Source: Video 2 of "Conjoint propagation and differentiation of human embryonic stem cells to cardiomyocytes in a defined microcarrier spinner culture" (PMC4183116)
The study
The authors grow human embryonic stem cells on small polystyrene beads (microcarriers) coated with poly-L-lysine and laminin, in a stirred spinner flask. They then apply a cardiomyocyte differentiation protocol to the resulting cell/bead aggregates in the same flask by changing the medium: the Wnt pathway modulator CHIR99021 at day 0, and IWP2, an inhibitor of Wnt production, at day 3. They compare this with flat monolayer culture and other formats.

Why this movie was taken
It shows live HES3 aggregates from the spinner culture at day 20 of differentiation. It is a single transmitted-light view with no fluorescent marker; the paper mentions phase-contrast microscopy for daily observation but does not state the optics for this file. The round spheres inside the cell clumps are microcarriers, about 100 µm across, which give a rough scale. There is a scale bar at lower left, but its value is not readable. Frame interval and playback speed are not stated.

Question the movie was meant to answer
What do the aggregates look like at day 20, and what, if anything, do they do over the recording?

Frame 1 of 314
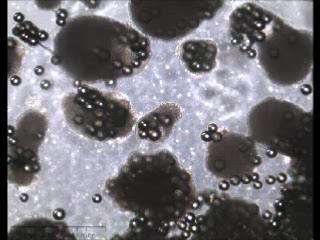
By day 20 the HES3 cells have built dense, multicellular tissues around their microcarriers. Human embryonic stem cells anchor to the laminin coating through integrins and spread over the bead, and their growth and cadherin contacts bind coated beads into aggregates. CHIR99021 blocks GSK3 and so activates Wnt signalling, pushing pluripotent cells toward mesoderm; IWP2 then stops Wnt secretion, which favours cardiac fate. Cardiomyocytes made this way usually fire spontaneously: calcium enters with each action potential, triggers further release from internal stores and drives sarcomere shortening, while gap junctions spread excitation so that coupled cells contract together.

Judged against the 100 µm beads, the aggregates run from about 0.3 mm to nearly 1 mm, and the thickest pass almost no light. Their organisation varies: some have smooth, rounded, bead-poor tissue with beads crowded at one end, probably where cells outgrew their support and compacted, while others are studded with beads throughout. A few beads lie bare, so cells either never colonised them or detached. A thin strand tethers one bead cluster to a large aggregate, and could pass on any pull.

Opacity reveals neither cell type nor core viability, and one frame cannot show contraction. Rhythmic shortening that carries the embedded beads with it would be the functional sign of cardiomyocytes.

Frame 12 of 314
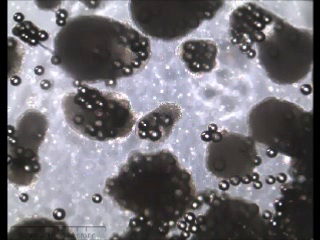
The two-lobed aggregate, smooth with beads massed at one end, is already relaxing as the recording opens. Its smooth lobe slides back by about a tenth of a bead diameter, roughly 10 µm: the far margin draws in, the upper margin moves out and the beads shift the same way. The return is fast at first and then slows, as expected when cross-bridges release and strained tissue recoils elastically. The shortening itself happened before the recording, so passive settling remains possible.

The studded aggregate begins to move about halfway through. Its pointed free end swings sideways by just under a tenth of a bead diameter and has not returned. The loose beads stay put, so bulk flow is not moving either tissue.

The large oval aggregate is quiet, and the strand from its tethered bead cluster neither tightens nor bends. This does not argue against cardiomyocytes there: stem-cell-derived cardiac tissue typically rests between spontaneous beats, as pacemaker currents bring the membrane back to threshold. Alternatively, few of its cells may be cardiac, or non-contractile tissue and stiff beads may damp their pull.

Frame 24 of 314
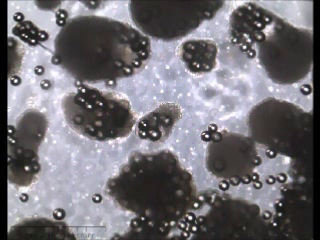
The large oval aggregate contracts, in two steps. After a quiet start, both ends push outward while its long sides withdraw, so the tissue becomes briefly longer and narrower. The smooth end then pulls in, and the faint embedded bead shifts toward the bead-rich end by about a third of a bead diameter while the pale window changes shape. A bead at the lower edge moves away from the bead-rich end first and then comes back. Free beads nearby hold their places, so neither flow nor stage drift explains this.

The sequence suggests that muscle running across the short axis, or in one region, shortens first and squeezes the rest before excitation reaches tissue along the long axis. Cardiomyocytes would do this as calcium rises and gap junctions carry the signal onward, with cell and laminin contacts passing force to the beads. The order could also come from uneven stiffness.

The studded aggregate slides toward the neighbouring bead-rich mass, and the mass moves with it. None of these tissues has fully recovered, so recoil is still needed to call either movement a beat.

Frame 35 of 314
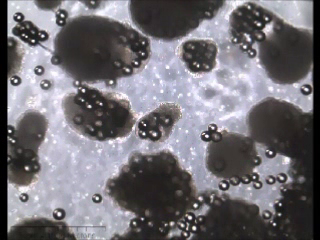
The large oval aggregate relaxes, completing one shortening-and-recoil cycle. Its smooth end and faint embedded bead move back away from the bead-rich end, mostly early, and then it stays quiet. The studded aggregate is pulled slightly farther before it too recoils, together with the beads joining it to the bead-rich mass. Nearby free beads stay fixed.

These reversals favour contraction over settling. In cardiomyocytes, SERCA pumps calcium back into internal stores and sodium-calcium exchange expels it; troponin then switches off the cross-bridges, and stretched tissue and matrix probably restore the shape.

Other tissues are just becoming active. The large smooth aggregate suddenly slides toward its free side by up to a tenth of a bead diameter, carrying its lower-edge bead, while its margin nearer the dark mass withdraws. In the two-lobed aggregate the bead end lifts and a brighter gap opens. The large aggregate beside the oval one pushes its bead-bearing end outward, and the smooth lobe at the edge of the view draws in its tip. None of these has recoiled by the end, but their different start times suggest more than one pacemaker.

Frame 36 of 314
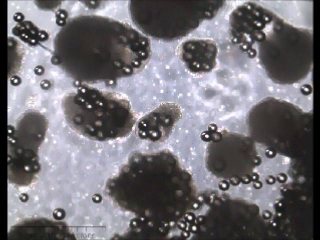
The aggregates do not change in this single-frame step, which is nearly a repeat of the same image: the recording refreshes only every few frames, so stillness here carries no information about the tissue. What it does show is who is resting and who is held in mid-beat.

The large oval aggregate keeps the relaxed shape it recovered after its shortening, with its pale window open and its tether unchanged. If its muscle is cardiac, those cells are probably in diastole, with calcium low and pacemaker currents slowly depolarising the membrane, though neither can be seen in transmitted light. The studded aggregate is close to its resting position too.

The large smooth aggregate is not at rest. It remains slid toward its free side, and the two-lobed aggregate still has its bead end lifted and its bead gap open. Both are probably under tension, with cross-bridges cycling. The bead-poor aggregate and its bead trio are unmoved, which does not show that they lack cardiomyocytes.

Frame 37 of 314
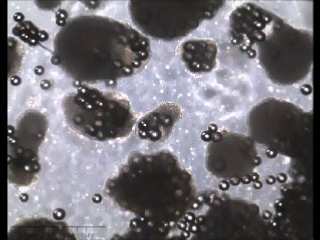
The two-lobed aggregate passes to the second stage of its beat, while the large smooth aggregate starts to recover from its own. In the two-lobed tissue the outer beads, lifted a few frames ago, drop back together by about a tenth of a bead diameter, the bead gap shifts with them, and the smooth lobe bulges outward at its far margin as its upper margin pulls in. Tissue shortening in one region would push the soft, nearly incompressible lobe ahead of it.

The large smooth aggregate's free margin draws inward and its lower-edge bead moves the same way by almost a tenth of a bead diameter. This looks like a second pull, but it undoes the outward slide of several frames earlier, so release is the better reading. Loose beads close by stay fixed, which argues against flow or stage drift.

The step looks instantaneous only because the recording refreshes every few frames; it cannot time an upstroke. The large oval aggregate stays relaxed, so these tissues are not all driven by one pacemaker. That two of them change together may be coincidence.

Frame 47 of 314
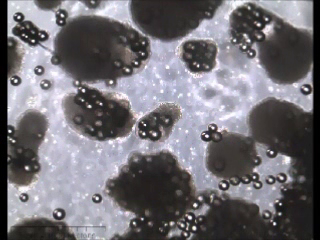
The two-lobed aggregate relaxes. Its smooth lobe's far margin returns inward by about a twentieth of a bead diameter, the upper margin moves back out and the beads settle, quickly at first and then slowly. It was also recovering when the recording opened, so this tissue now shows the end of one cycle and nearly all of another, good evidence that it beats repeatedly. If these are cardiomyocytes, calcium is being cleared and stretched tissue is restoring the shape. The large smooth aggregate settles too, with only small movements left.

The large aggregate beside the oval one, partly out of view, goes through the second part of its own contraction. Its bead-bearing end, which had pushed outward, now draws in, and its lower margin bulges by about a twentieth of a bead diameter. Muscle shortening along one axis at nearly constant volume would do this; with no full recoil yet, a slight roll remains possible.

The oval aggregate keeps its pale window and tether unchanged. The staggered activity fits separate pacemakers better than one rhythm shared across the dish.

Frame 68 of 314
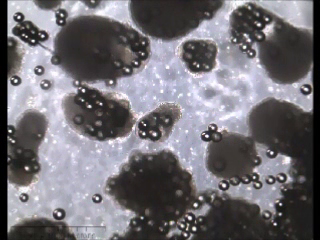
The large aggregate beside the oval one relaxes early: its bulged lower margin draws back and its bead-bearing end moves outward again. This recoil makes a twitch more likely than a slight roll. As a twitch ends, falling calcium releases the cross-bridges and elastic tissue restores the longer, narrower shape; transmitted light shows only the shape change.

The studded aggregate begins another contraction about halfway through. Its pointed free end swings sideways by nearly a fifth of a bead diameter and the beads along its upper margin shift outward, while the side facing the bead-rich mass slides toward that mass by only about a third as much. The loose beads nearby stay put. Unequal movement means the tissue is deforming or turning about its attachment, not drifting, and it repeats the sideways swing that opened its first pull. It has not reversed by the end.

The smooth lobe at the edge of the view lengthens slightly and then starts to draw its tip in. The oval aggregate keeps its relaxed shape, so its rhythm, if it has one, includes a long pause relative to its twitch.

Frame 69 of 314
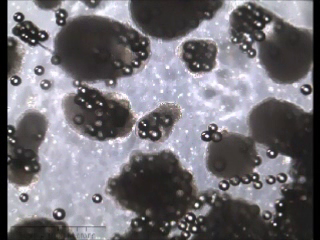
The studded aggregate is pulled hard toward the neighbouring bead-rich mass, the second stage of the beat that began with its sideways swing. Its pointed free end, its surface beads, the bead near the opposite side and the beads between the two tissues all shift by about a tenth of a bead diameter, while loose beads in the open medium barely change, so flow or stage drift cannot explain it. The apparent jerk reflects how seldom the recording refreshes its image; several frames of motion probably appear here at once.

The bead-rich mass moves at the same moment and in the same direction, by as much. The two tissues therefore act as one mechanical unit, with cardiomyocytes in the mass, in the studded tissue or in both passing force through cell contacts and laminin-coated beads. Only recoil would complete the twitch.

The two-lobed aggregate also starts to move, its bead end lifting as it did at the start of its earlier beat. The oval aggregate stays relaxed, so its activity remains out of step with both.

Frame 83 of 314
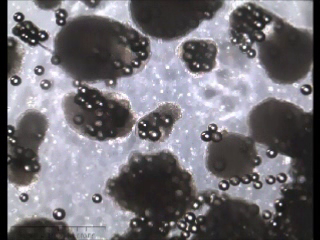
The studded aggregate relaxes, completing a second contraction-and-recoil cycle. It stays pulled in for the first half of the interval. Its pointed free end, the bead near its opposite side and the beads joining it to the bead-rich mass then move back by about a tenth of a bead diameter, while loose beads nearby stay fixed. The contact between the two tissues probably acts as a spring: shortening strains it, and the stored strain returns both once calcium falls and cross-bridges release.

The large smooth aggregate twitches as the studded tissue lets go. It slides toward its free side by up to a tenth of a bead diameter, as in its first beat, and begins to return. It could be activated later than the mass it touches, or be pushed by that mass as it rebounds.

The two-lobed aggregate completes another beat: its lobe bulges at the far margin and then draws back. The smooth lobe at the edge of the view lets its drawn-in tip move out again, so its slight outward movement is relaxation. The oval aggregate stays relaxed.

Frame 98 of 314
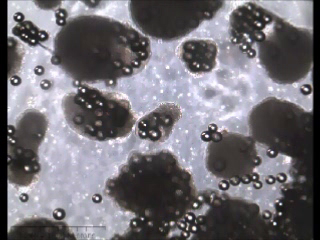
The beating aggregates recover, and the movement left is mainly slow relaxation. The large smooth aggregate's free margin creeps inward, with the bead on its lower edge, by a few hundredths of a bead diameter. This continues its return from the outward slide of its last beat, so it is recovery and not a new shortening. The two-lobed aggregate's smooth lobe also creeps back. Such tails are expected once most cross-bridges have released: cell and matrix viscosity slows the last part of an elastic recoil.

The studded aggregate drifts back to its resting position beside the bead-rich mass, which returns with it. The large oval and bead-poor aggregates hold their places, as do the loose beads, so the slow recovery is not stage drift.

One tissue contracts. Late in the interval the smooth lobe at the edge of the view lengthens at its tip while its bead-bearing base shifts the other way, the same opening movement as its earlier beats. The change is only a few hundredths of a bead diameter, but its repetition makes a twitch probable. It has no visible contact with the studded tissue and starts while that tissue rests, which fits a separate pacemaker.

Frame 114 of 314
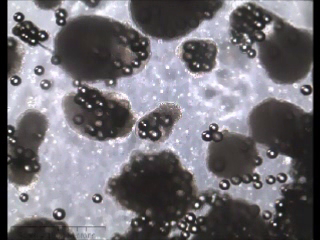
The bead-poor aggregate contracts or is pulled for the first time, the largest movement it has shown. Starting with the first frames, its free left-behind margin away from the large smooth tissue draws in by about a tenth of a bead diameter, its bead trio and lower beads move the same way, and its opposite margin is pushed out by slightly less. It stays displaced to the end. The studded aggregate's earlier pulls did not move it like this, so its own muscle is the better explanation, although a pull through a contact cannot be excluded.

The studded aggregate begins its third contraction almost as early. Its pointed end swings sideways, and then the whole tissue and the bead-rich mass slide together in steps, reaching more than a tenth of a bead diameter by the end. This repeats the order of its earlier beats, as expected if the same cardiomyocytes shorten against the same attachment. Recoil has not followed.

The two-lobed aggregate beats again, its lobe bulging after its bead end lifts. The large smooth aggregate shifts slightly with the mass it touches. The oval aggregate stays relaxed.

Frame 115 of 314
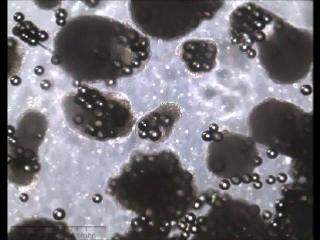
The aggregates show no resolvable movement in this single-frame step, because the image has hardly refreshed. The studded aggregate holds the position it reached by the end of the last interval: its pointed free end and surface beads neither advance toward the neighbouring bead-rich mass nor recoil. If this is a twitch, its muscle is probably near peak shortening, with calcium still high enough to keep cross-bridges cycling against the stretched attachment. The bead-poor aggregate also remains displaced. One frame cannot separate that from a lasting shift in position, so both beats remain unconfirmed.

The smaller bead-bearing aggregate above the studded one and the smooth lobe at the edge of the view keep their embedded beads at the same spacing. The oval aggregate stays relaxed, with its pale window open and its tether unchanged, extending its pause without showing whether another beat will follow.

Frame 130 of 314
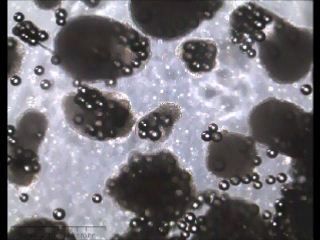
The studded aggregate relaxes, confirming that its last pull was a twitch and giving it a third contraction-and-recoil cycle. Its pointed free end, the bead near its opposite side and the beads joining it to the bead-rich mass all move back, mostly within a few frames, and settle about halfway through. This return is quicker than the stepwise pull that preceded it, so the recording does not show the fast rise and slow fall usually expected of a cardiac twitch. In a linked pair of tissues, regions activated one after another could stretch out the pull. The bead-rich mass returns at the same time, its upper margin rising.

The bead-poor aggregate snaps back early, and its trio and lower beads return with it. That completes a contraction-like cycle of its own. It recovers with the studded tissue but did not move in that tissue's earlier beats, so the shared timing is weak evidence for a shared pull.

The large smooth aggregate slides outward and recovers as the others let go, its third such twitch, again just behind the studded beat. The oval aggregate remains relaxed.

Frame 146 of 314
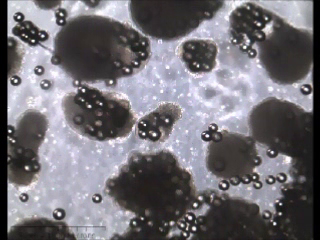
The two-lobed aggregate beats again late in the interval, on the pattern of its earlier cycles. It creeps through the end of its last recovery, then its bead end lifts. The beads then drop back, opening a brighter gap among them, the pale window beside them changes shape, and the far margin of the smooth lobe bulges outward by nearly a tenth of a bead diameter. The free bead next to the lobe stays nearly put, so drift is unlikely. By the end the tissue has only begun to recover.

The repeated order suggests that two regions shorten in turn, or that one shortening is followed by a rebound. Cardiomyocytes near the bead-rich end could rearrange the beads and push the soft, nearly incompressible lobe outward, though transmitted light cannot place the muscle. Beats now recur at a steady spacing, as expected of one dominant pacemaker.

The smooth lobe at the edge of the view also completes a small beat, and the small bead-bearing aggregate above the studded one shifts by a few hundredths of a bead diameter. The studded, oval and bead-poor aggregates rest.

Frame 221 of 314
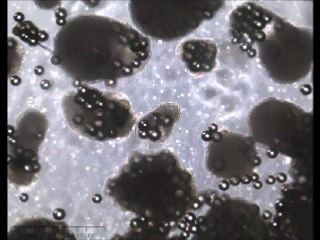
The aggregates beat repeatedly in place, and several rhythms can now be separated. The large oval aggregate contracts again soon after the interval opens: its ends push outward, its smooth end then draws in with the faint embedded bead, and it recoils. That ends its long pause and repeats its first beat. The large aggregate beside it also shortens and recoils.

The studded aggregate and the bead-rich mass contract twice, about 45 frames apart, and are still easing back at the end. The large smooth aggregate twitches twice, each time within about ten frames of their pull. These touching tissues probably share a rhythm through electrical or mechanical contact.

The two-lobed aggregate recovers from its beat and completes two more, about 35 frames apart, matching its earlier spacing but not that of the studded tissue. The smooth lobe at the edge of the view beats at a similar interval. The two-lobed tissue also shifts slowly as a body by a few hundredths of a bead diameter, although its shape recovers each time. Tissue and bead attachments evidently store strain and release it elastically.

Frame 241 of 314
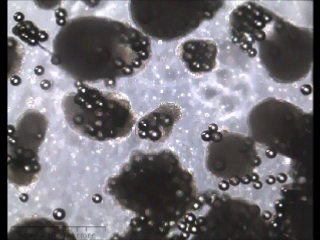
The large oval aggregate contracts again after a pause shorter than its previous one. It rests through most of the interval. Near the end its two ends push outward, and then its faint embedded bead shifts toward the bead-rich end by about a third of a bead diameter. The bead at its lower edge is carried the other way, with the smooth end. Nearby free beads stay put. The pattern repeats its earlier beats, as expected if the same coupled cardiomyocytes shorten against the same attachments, while the unequal pauses suggest that its pacemaker cells reach threshold irregularly. Recoil has not yet followed.

The studded aggregate and bead-rich mass, still completing their last recovery at first, start another contraction at nearly the same time. The pointed end swings sideways by more than a tenth of a bead diameter and the tissue slides toward the mass. The large smooth aggregate ends with its free margin farther out, again close behind them.

The two-lobed aggregate enters the first stage of its next beat, its bead end lifting and a brighter gap opening among its beads.

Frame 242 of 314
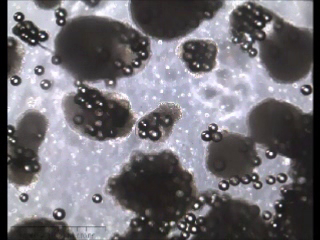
The large oval aggregate moves into the second stage of its contraction: the smooth end, until now pushed outward, draws toward the bead-rich end by nearly a tenth of a bead diameter. The bead at the strand attachment and the bead at the lower edge follow, and the faint embedded bead, already displaced, moves only slightly. The outermost beads of the bead-rich end ease back a little while free beads nearby hold still, so the tissue is deforming, not drifting. Cross-bridges are probably still pulling while calcium is high, now along the long axis.

The tethered bead cluster hardly moves as its attachment shifts, so the strand probably stretches or takes up slack, transmitting little force.

Other tissues are active in the same step. The studded aggregate and bead-rich mass advance a little farther in their own contraction, and the large smooth aggregate shifts with its lower-edge bead. In the two-lobed aggregate, beads at the edge of the cluster move toward the lobe as its beat proceeds. Only the bead-poor aggregate is clearly at rest. Simultaneous activity here need not mean coupling, since the rhythms differ in earlier intervals.

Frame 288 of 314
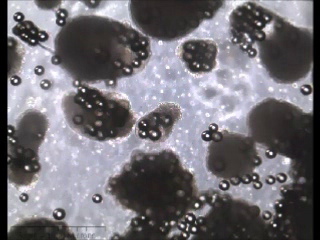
The large oval aggregate finishes its contraction early, rests, and then beats once more. In the first recoil its smooth end and faint embedded bead move back from the bead-rich end. Late in the interval the ends push out again, the smooth end draws in with the faint bead, and by the close it is only partly relaxed. Its pauses are shortening, so its pacemaker is firing faster or more fully driving the tissue.

The bead-poor aggregate contracts for the second time. Its free margin draws in and its bead trio follows by about a tenth of a bead diameter; most of this reverses before the end. It repeats its first cycle almost exactly, after a long pause and without a studded pull at its start, so an origin in its own muscle is now likely.

The studded aggregate and bead-rich mass recover slowly, then contract again at the end, with recoil still to come. The large smooth aggregate makes an extra shift between its twitches, no longer strictly one for each studded beat, before sliding outward again beside the new pull. The two-lobed aggregate completes its beat and one more, at its usual spacing, and the large aggregate beside the oval one also beats.

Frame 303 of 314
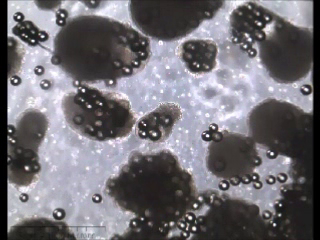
The studded aggregate relaxes, completing its strongest contraction so far. It stays displaced at first. Its pointed free end then springs back from the bead-rich mass by about a fifth of a bead diameter, mostly within a few frames, and the bead near its opposite side and the joining beads return by slightly less. The mass returns with it. Nearly the whole tissue moves and recoils together, so much of the pull probably comes through its join with the mass, while the extra swing of the free end suggests that it also shortens or turns itself.

The large smooth aggregate recovers from its own outward slide over the same interval: its free margin draws inward and its lower-edge bead shifts back. The inward movement is therefore release, not a new shortening.

The oval aggregate completes its recovery and is at rest by the end, with its faint embedded bead back in place. The two-lobed aggregate also rests. The smooth lobe at the edge of the view lengthens again at its tip, opening another of its small beats. Calcium-driven sarcomere shortening would explain these repeated deformations, but only the movement is visible.

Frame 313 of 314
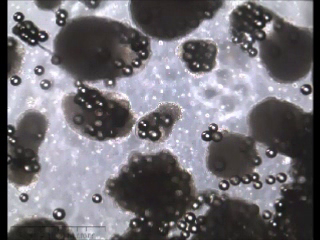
The large oval aggregate begins another contraction, and the recording ends before it relaxes. Its faint embedded bead first edges away from the bead-rich end. It then shifts toward that end by about a third of a bead diameter, while the bead-rich end pushes outward and the long sides withdraw, so the tissue becomes longer and narrower. This is the opening pattern of its earlier beats: muscle across the short axis probably shortens first at nearly constant volume. The pause before it is the shortest yet, so this tissue has been beating faster.

The two-lobed aggregate enters its next beat on schedule, its bead end lifting. The smooth lobe at the edge of the view draws in its tip. The large smooth aggregate shifts abruptly with its lower-edge bead while the studded aggregate rests, so it can move without a studded pull.

Repeated, reversible deformations at several different intervals make functional cardiomyocytes in several aggregates the best explanation, with some touching tissues moving together and others apart. Without a frame interval, calcium signal or cell marker, beat rate, muscle location and cardiomyocyte purity remain unknown.

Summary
By day 20, HES3 cells have built dense tissues around laminin-coated beads, and many of these contract and recoil spontaneously. In cardiomyocytes, calcium entry triggers internal release and sarcomere shortening. Calcium clearance and elastic strain then restore shape. Only the deformation is visible here, mostly 3 to 30 µm.

The two-lobed aggregate beats steadily, about every 35 frames, with abrupt shifts near frames 37, 76, 108, 143, 177, 212, 246 and 283. It begins the movie finishing one beat and ends it entering another. The studded aggregate and the bead-rich mass move together about every 44 frames, being pulled in near 29, 73, 113, 160, 201, 244 and 291. The large smooth aggregate slides outward a few frames later in each cycle (29, 76, 117, 160, 201, 240, 287), with extra shifts near 261 and 304. The oval aggregate beats irregularly, starting near 16, 150, 237, 277 and 305, each pause shorter than the last; the final beat is unfinished. The bead-poor aggregate contracts twice (99–120 and 264–288), and the large aggregate beside the oval one three times (27, 153 and 257).

Shapes recover after each beat, but the two-lobed aggregate also shifts slowly as a body, by about 14 µm over the movie, while free beads far from the tissues stay fixed.

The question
The movie answers this well for behaviour. The aggregates are compact and opaque, some smooth and bead-poor, others studded with beads, and at least eight contract or are moved by contraction. The best evidence is repetition: eight full two-lobed beats, seven studded cycles and four complete oval cycles. Free beads away from the tissues move far less, which argues against flow or drift.

Cardiomyocytes are the best explanation, but identity, purity and core viability are not shown. In related microcarrier cultures, troponin-positive cells ranged from about 14 to 83% between cell lines under one protocol [PMC7076930]. Rate in beats per minute cannot be given without a frame interval. Two small or studded aggregates in the centre move no more than free beads, but cannot be scored as lacking muscle.

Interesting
1. The dish holds several rhythms, some probably shared. Studded tissue, bead-rich mass and large smooth aggregate touch and keep the 44-frame rhythm for most of the movie, until the smooth one adds shifts. Cardiac spheroids can synchronise through a mechanical link alone [PMC8313529], and fibroblasts can connect cardiomyocytes electrically [PMC3123623]. Passive pushing by the mass is also possible. Calcium imaging before and after cutting the contact would separate these. The two-lobed aggregate and the smooth lobe at the edge of the view, over 2 mm apart with no visible link, also share a period of about 35 frames with a nearly fixed delay; similar intrinsic rates could explain this.

2. Contractions often have two stages. The oval lengthens and narrows before its smooth end pulls in, and the two-lobed bead end lifts before its lobe bulges. Regions may be excited in sequence, or one shortening may be followed by rebound or rotation. Optical mapping with bead tracking could decide.

3. The oval's pauses fall from about 134 frames to under 30. Warming or light, recovery after handling, or irregular pacemaker firing could each cause this; a longer recording at controlled temperature would test it. The image refreshes only every few frames, so true upstroke speed is not available, and the studded pull is not consistently faster than its recoil.

